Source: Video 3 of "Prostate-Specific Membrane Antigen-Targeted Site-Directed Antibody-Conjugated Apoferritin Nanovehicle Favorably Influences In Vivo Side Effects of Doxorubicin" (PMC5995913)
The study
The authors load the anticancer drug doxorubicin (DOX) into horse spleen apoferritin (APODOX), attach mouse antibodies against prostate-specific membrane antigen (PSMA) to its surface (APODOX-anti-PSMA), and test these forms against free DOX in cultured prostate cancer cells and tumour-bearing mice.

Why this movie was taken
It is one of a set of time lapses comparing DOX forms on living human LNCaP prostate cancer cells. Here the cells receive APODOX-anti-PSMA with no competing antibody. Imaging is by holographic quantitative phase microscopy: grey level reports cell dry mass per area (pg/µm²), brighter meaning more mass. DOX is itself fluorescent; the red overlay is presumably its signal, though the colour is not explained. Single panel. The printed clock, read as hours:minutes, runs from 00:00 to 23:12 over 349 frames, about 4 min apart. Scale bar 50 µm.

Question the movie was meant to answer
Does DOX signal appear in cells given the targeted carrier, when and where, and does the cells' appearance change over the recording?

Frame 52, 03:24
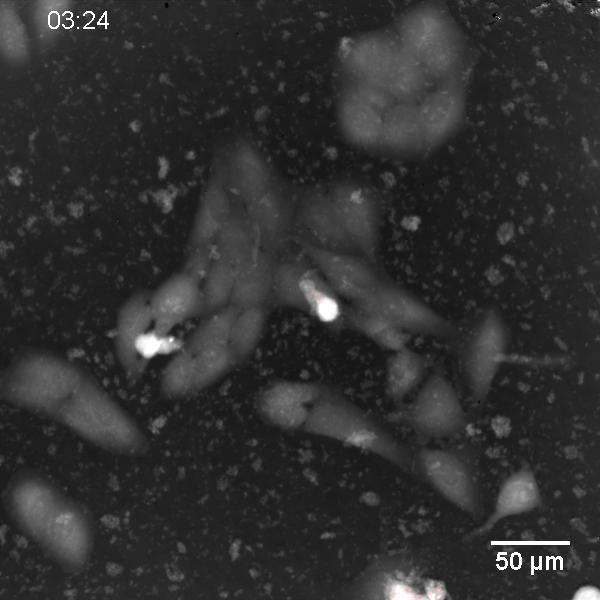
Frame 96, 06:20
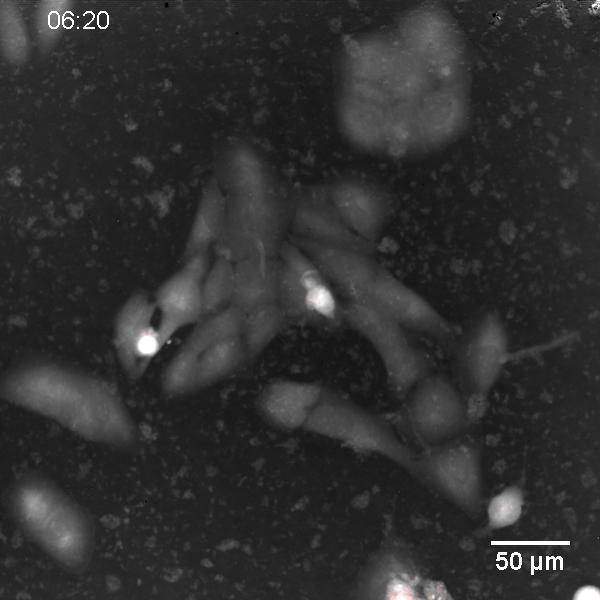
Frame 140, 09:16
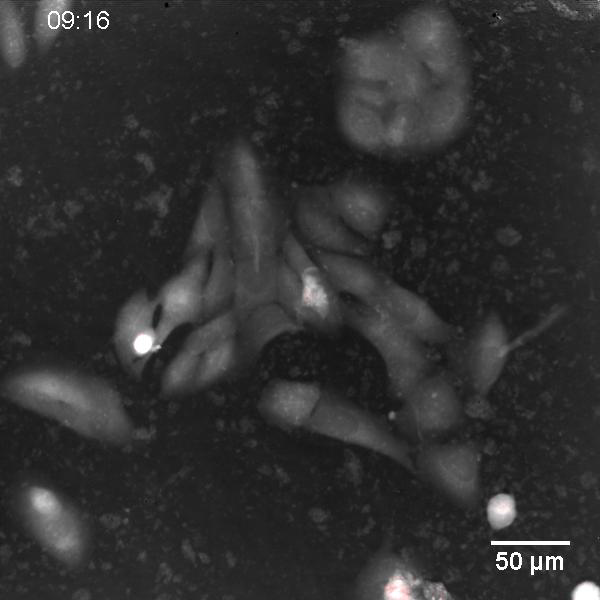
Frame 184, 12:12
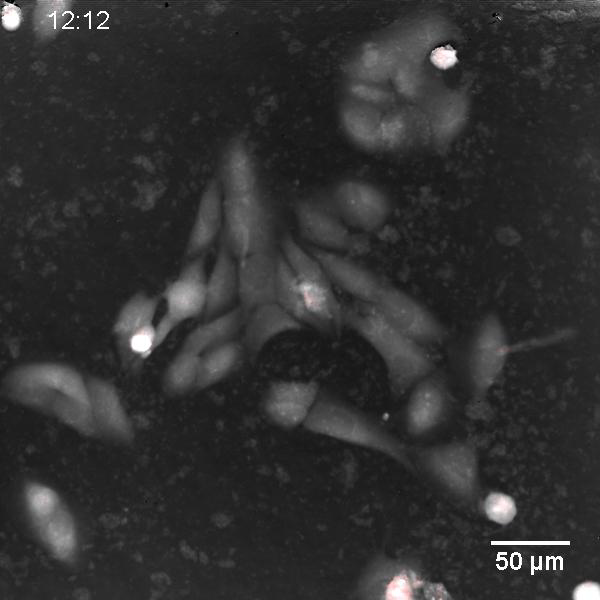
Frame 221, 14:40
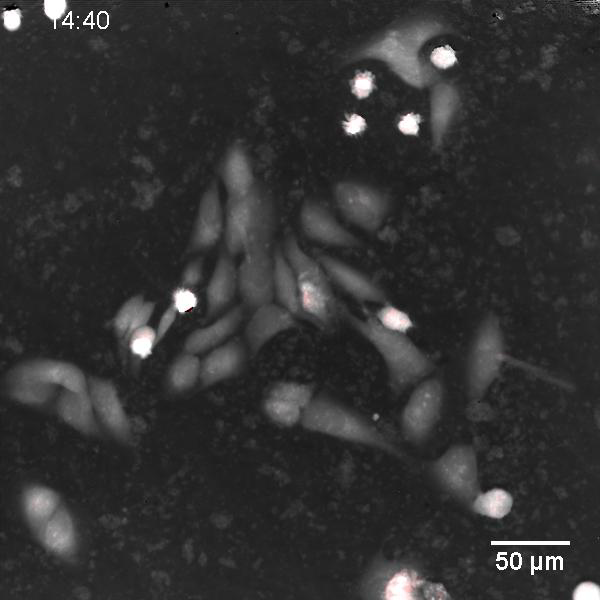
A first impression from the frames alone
A living neighbour may engulf the dead club-shaped remains and hold them until it dies itself. From about 05:16 the remains lie within, or tightly on, the outline of an elongated living cell and stay aligned with it for about 12 h. Curved ridges arch over their upper end from about 06:00. Inside this outline the remains turn granular, lose dry mass and carry speckled DOX signal. When the long cell contracts from 17:32, the remains are not left behind as a separate body on the glass. Established: epithelial cells can engulf apoptotic neighbours. Inference: this could be non-professional efferocytosis, with phagolysosomal digestion, giving a second, PSMA-independent route for DOX into a living cell. Simple overlap or tight adhesion remains possible, and my earlier note treated the remains as lying over the cell.

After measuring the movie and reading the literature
Dead remains on a living cell: engulfment unproven
In one cell pair, bright cell remains sit within the outline of a neighbouring living cell for about 14 hours, but the movie cannot tell swallowing from simple overlap, and when the pair contracts it leaves two touching bodies, not one.

First, what is missing: the tests that could show swallowing (a z-section, a host membrane dye, a pH label, an engulfment block) cannot be run on these files. There is also only one pair. The sitting of the remains in a living cell's outline is real; the eating is untested.

The club has two parts. A thin, faintly red spindle is present from the first frame. Beside it a rounded cell divides at frames 4-12; one daughter spreads and fades, the other stays a compact, very bright ball against the spindle. Their grey masses, 46,000 plus an expected 61,000, roughly match the club's 101,000. By about 03:40 the club overlies a neighbouring cell. It stays until 17:32, moving about 6 um after frame 100, while the ball dims, turns granular and carries red.

The signs read as engulfment weaken on inspection. The arc at the upper end appears to begin as the curled tail of the spindle. The apparent mass loss, 101,000 to 37,000 above the host, rests on a fixed threshold and a rising host level, so it may be spreading. No red is measured in the upper half of the outline until contraction, within the limits of compressed colour. The host outlived at least three adjacent cells.

At frames 265-272 the pair does not become one body. The lower part begins rounding where the remains were; the upper follows within about 20 min. The two bodies have nearly equal grey mass, 61,000-66,000, close to a neighbour at 58,000-60,000. That fits two cells in contact with remains over one of them. It also fits one large host with a held inclusion, or a daughter that never died.

Video 2 supplies one control. A granular, red-speckled corpse lies within a living cell's outline for about 16 h, then beside it as that cell shrinks. The measured parting is small (2-4 px), and late expulsion would look alike. Still, long overlap in these projected images does not prove uptake. Against overlap, the pair here leaves no granular residue outside; that keeps internalisation possible at about one in five. Engulfment is shown in 0 of 4 other movies.

The paper does not mention this: it reports shrinkage at 10 h, budding at 14 h and mean drug signal. Entry of mitotic daughters into adherent neighbours and uptake of dead cells by ordinary cells are established elsewhere. If true, this would add only a cell line and a drug setting.

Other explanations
1. True internalisation, by efferocytosis or mitosis-linked entosis (about 20%). For: the ball is one daughter of a division (frames 4-12), the moment when mitotic entosis occurs (PMC5505699); it keeps its place, dims and becomes granular, has an arc at one end, and leaves no granular residue outside. Against: no depth information; the arc may be the remains' own tail; two end bodies; the one Video 2 lookalike ended up outside.
2. The compact daughter never died but re-spread among its neighbours, then rounded as the lower sphere (about 20%). For: gradual dimming over frames 60-124, a pointed lower end at frames 96-112, lower body ~66,000 against 61,000 expected. Against: it looked denser than its parent (saturated at half the mass), became granular, and carried red early.
3. Artefact of drift, focus, splice or scaling (about 5%). Against: no duplicated frames or splice. Saturation and block-compressed red do limit the mass and colour readings.
DOX transfer to the host: not supported in this 1 pair. The upper half read 0.0 red until contraction (2.3 at frame 266, 17.4 at 267); this cannot exclude weak transfer. Neighbours without such remains also redden as they condense. The host died after at least 3 adjacent cells (shrunken by about frames 230, 242 and 248), so nothing suggests its death was hastened.

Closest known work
Nearest opened: PMC5505699 (keyword passages). Dividing cells or single daughters enter adherent neighbours and mostly die inside, in Cdc42-depleted 16HBE and in MCF7 and HCT116; time-lapse, confocal and electron microscopy prove uptake. Same: one daughter, adherent neighbour, around division. Differs: uptake not proven here; LNCaP cells and a DOX carrier. Left as new if uptake were proven: only the cell line and drug setting.
PMC6695441 (opened, keyword passages): uptake of dead cells by 21 normal lines, cancer examples cited; dyes and heat-killed cells.
PMC3409234 (abstract only): LIP-expressing breast cancer cells engulf neighbours.
PMC6796833 (listing only): non-professional uptake of necroptotic and pyroptotic cells.
PMC10465384 (abstract only): efferocytosis in prostate cancer, by macrophages.
No LNCaP entosis or efferocytosis, and no DOX transfer through an engulfed corpse, surfaced; that is a limited search.

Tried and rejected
Mass loss as proof of digestion: rejected, because threshold, clipping and a rising host level confound it. Mass conservation through contraction: the total falls from 152,000 to 128,000 while up to 19% of pixels clip, so it is a lower bound and decides nothing. Splitting the two bodies by watershed failed at frames 270-272 and 340-349; those values were not used. Red over time: not compared, because the noisy red frames in Videos 2 and 5 suggest changed scaling and colour is block-compressed. Bright and red centroids in Video 2 part by only about 2-4 px, so the control rests on the image sequence, read by eye. The left-hand dead ball of this movie stays a bright ball and gave no test. Video 5 remains had no clear ending. Video 4 has a red spot in or on a living cell, origin unclear.

